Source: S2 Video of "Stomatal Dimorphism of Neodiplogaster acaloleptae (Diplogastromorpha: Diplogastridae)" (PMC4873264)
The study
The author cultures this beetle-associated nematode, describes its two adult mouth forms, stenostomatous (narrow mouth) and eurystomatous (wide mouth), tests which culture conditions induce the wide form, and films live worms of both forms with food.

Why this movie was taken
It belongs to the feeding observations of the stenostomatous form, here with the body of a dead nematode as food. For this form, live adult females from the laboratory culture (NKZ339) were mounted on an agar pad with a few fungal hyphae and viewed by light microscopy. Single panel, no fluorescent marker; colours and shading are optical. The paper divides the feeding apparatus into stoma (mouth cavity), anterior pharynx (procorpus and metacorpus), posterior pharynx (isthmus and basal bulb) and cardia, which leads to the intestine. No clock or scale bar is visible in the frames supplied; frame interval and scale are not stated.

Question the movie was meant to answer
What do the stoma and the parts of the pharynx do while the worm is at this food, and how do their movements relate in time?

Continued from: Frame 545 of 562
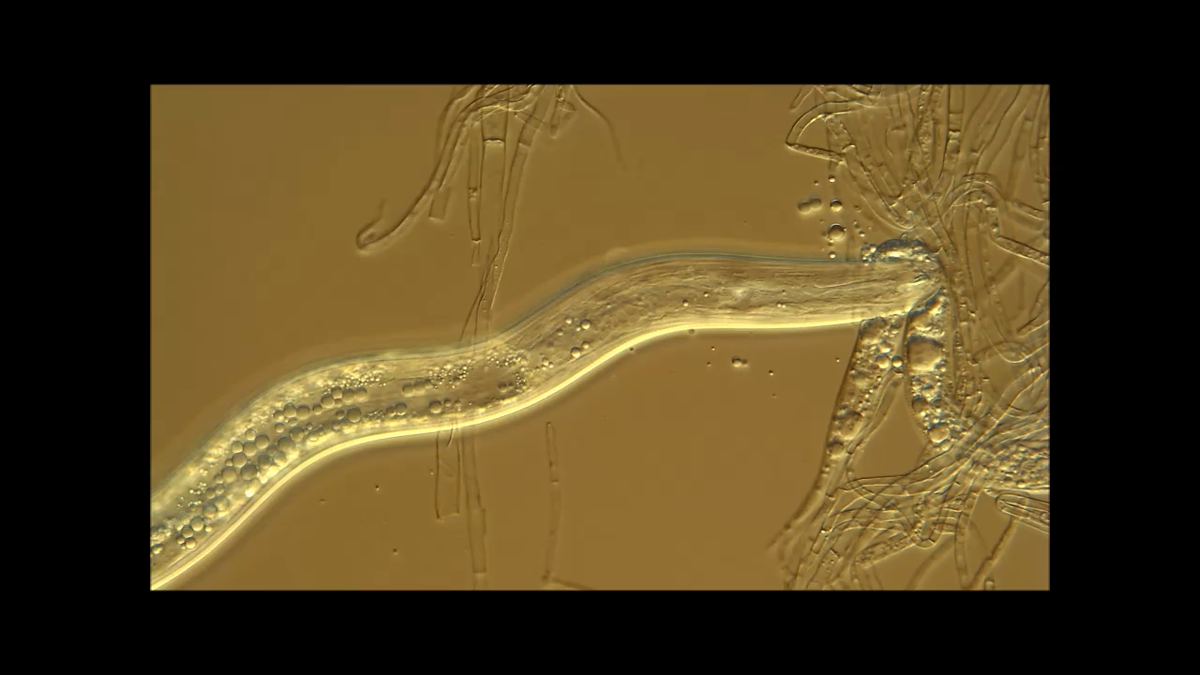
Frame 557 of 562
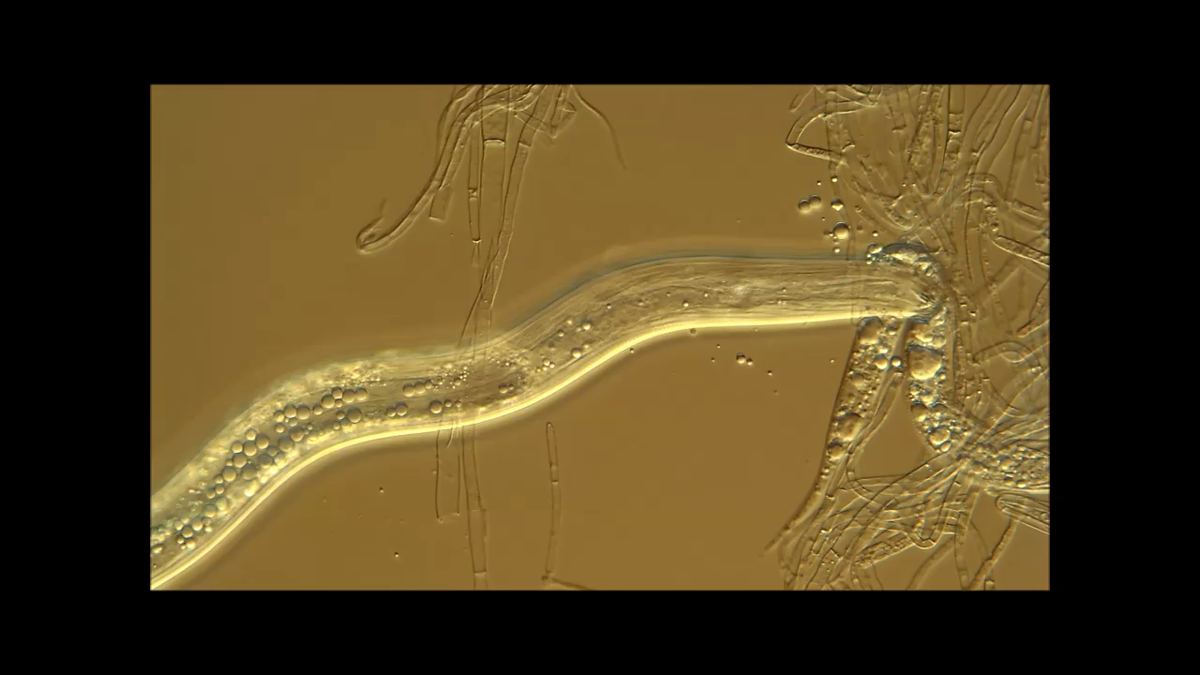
The female carries her head from the hyphal side, through the body axis and over to the droplet-filled side, completing the swing that opened this new bout. She comes nearly into line by about frame 548 and then tilts further while her trunk stays almost still. Head muscles are probably shortening and relaxing alternately on opposite sides. A large droplet in the food beside her lips moves away slightly, so she is probably pushing on the food, which supports probing or scraping. If she lies on her side, as nematodes on agar usually do, these swings are dorsoventral and could press the dorsal tooth against the food; that is a guess.

No pump stroke is seen during the swing. The metacorpal patch keeps its form in every frame, and the rounded bodies of the posterior pharynx make no stroke-like shift, although strokes were readable at this same superficial level while the head was still. The pump is probably held off, or slowed, while the head moves.

The lip ribs reappear as a fan when the head straightens, so tilt had hidden them. They then turn with the lips, without a distinct tooth stroke. No bolus passes.

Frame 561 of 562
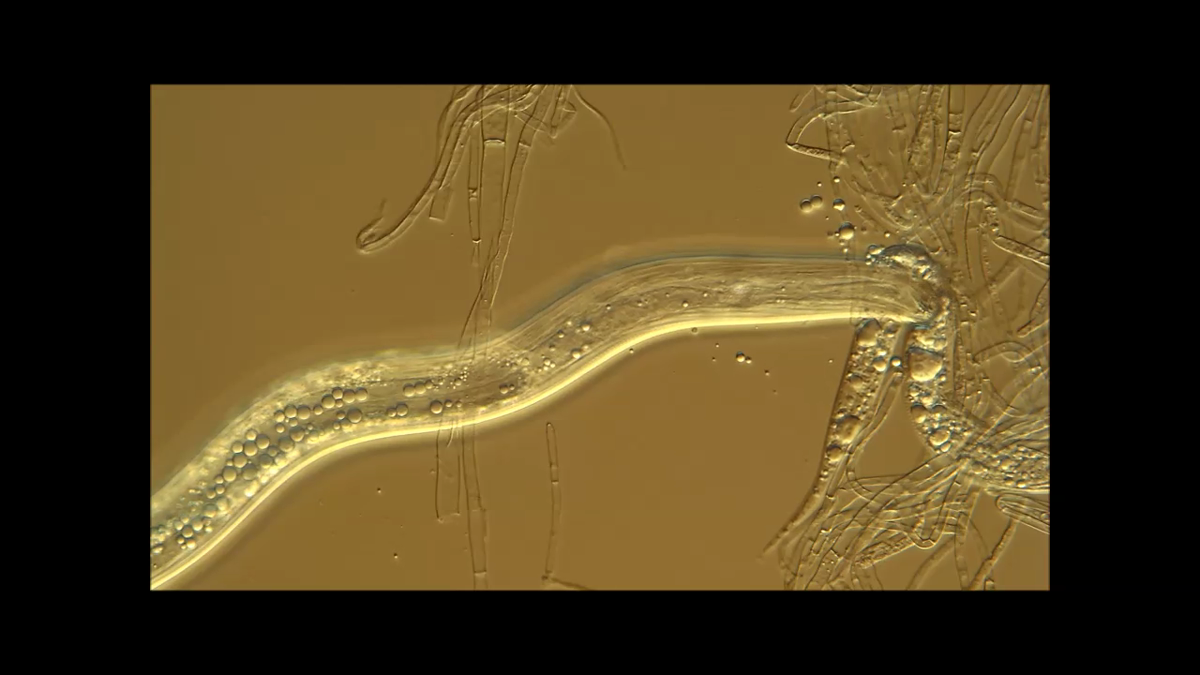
The female keeps her lips tilted into the droplet-filled food and bends her head a little further over these last frames, with her trunk still, so the head muscles on that side are probably still shortening. The dark lip ribs turn with the lips and soften in the last step as the material around her mouth shifts. A slight tilt out of focus would do this too, so it is not a tooth stroke. A free droplet beside her head creeps toward the food, but not to her lips, and nearby particles hardly move. Local fluid displacement explains this better than suction.

The metacorpal patch does not open, so pumping is still suspended or slow. Across the movie, stoma, metacorpus and basal bulb move together in repeated strokes. All three start within about a frame of one another, sometimes with the stoma slightly ahead, and the metacorpus closes first. Head swings and fast pumping alternate. The action of the tooth, and whether material reaches the intestine, remain unresolved.

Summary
The feeding tube of this narrow-mouthed female works as a rhythmic pump whose parts move in a set order. She makes about 51 metacorpal strokes in 562 frames. In each, the lumen lining opens from a cup to a ring, usually for about three frames, then closes; in related nematodes radial muscles open the lumen and relaxation closes it (PMC4791602). The rigid stoma slides toward the lips, the metacorpus shifts back and the flexible procorpus straightens between them; it buckles when they return. The basal bulb shifts too. Strokes come about every ten frames until frame 258, despite short pauses. While she swings her head from side to side (about frames 262–385), they slow to every 15–20 frames. They return to every five to ten while the head is still (about 390–518), and only one is seen in the final swings. A few strokes are much deeper (159–160, 234–235, probably 498–499), and in the first two the procorpus lumen also parts. No bolus was seen, so any intake was probably fluid or very fine material.

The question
Stoma, metacorpus and basal bulb start each stroke within about a frame of one another, and the stoma base is sometimes one or two frames ahead (before the strokes at 140, 220 and 235). The metacorpus closes first. The stoma base slides back about one frame later. In the fast phase (400–517) the basal bulb usually returns two to three frames after metacorpal closure, with a pale space at its rear near the cardia in some views. This order would pass fluid backward. The late bulb movement is not constant: it is absent after the strokes at 72 and 82 and after all seven between 277 and 384, when the bulb moves only with the metacorpus. The procorpus stays a single line in ordinary strokes. Tooth movement and passage through the cardia are not resolved. With no stated frame interval, rates can be given only in frames.

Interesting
1. Head swings and fast pumping alternate. The female may switch between working the food open and drawing from it. The timing is clear in one long bout and one short one; the cause is a guess. In *Pristionchus*, pumping falls by half during predation, when the teeth move (PMC5677172). Recording head angle and strokes with and without food would test whether the two states exclude each other.

2. The stoma base moves with nearly every stroke that can be read. In a close relative the teeth are joined to this cuticular cylinder (PMC10119125), so each pump stroke may also drive the teeth into the food. High-speed imaging at the plane of the dorsal tooth would show whether it moves with the base.

3. The late movement of the basal bulb follows some strokes and not others. In *C. elegans*, isthmus peristalsis is a separate contraction that is much less frequent than pumping (PMC6499512), so this may be a comparable transport step, used when there is fluid to pass on. Tracking dye or fine beads through the isthmus would test it.

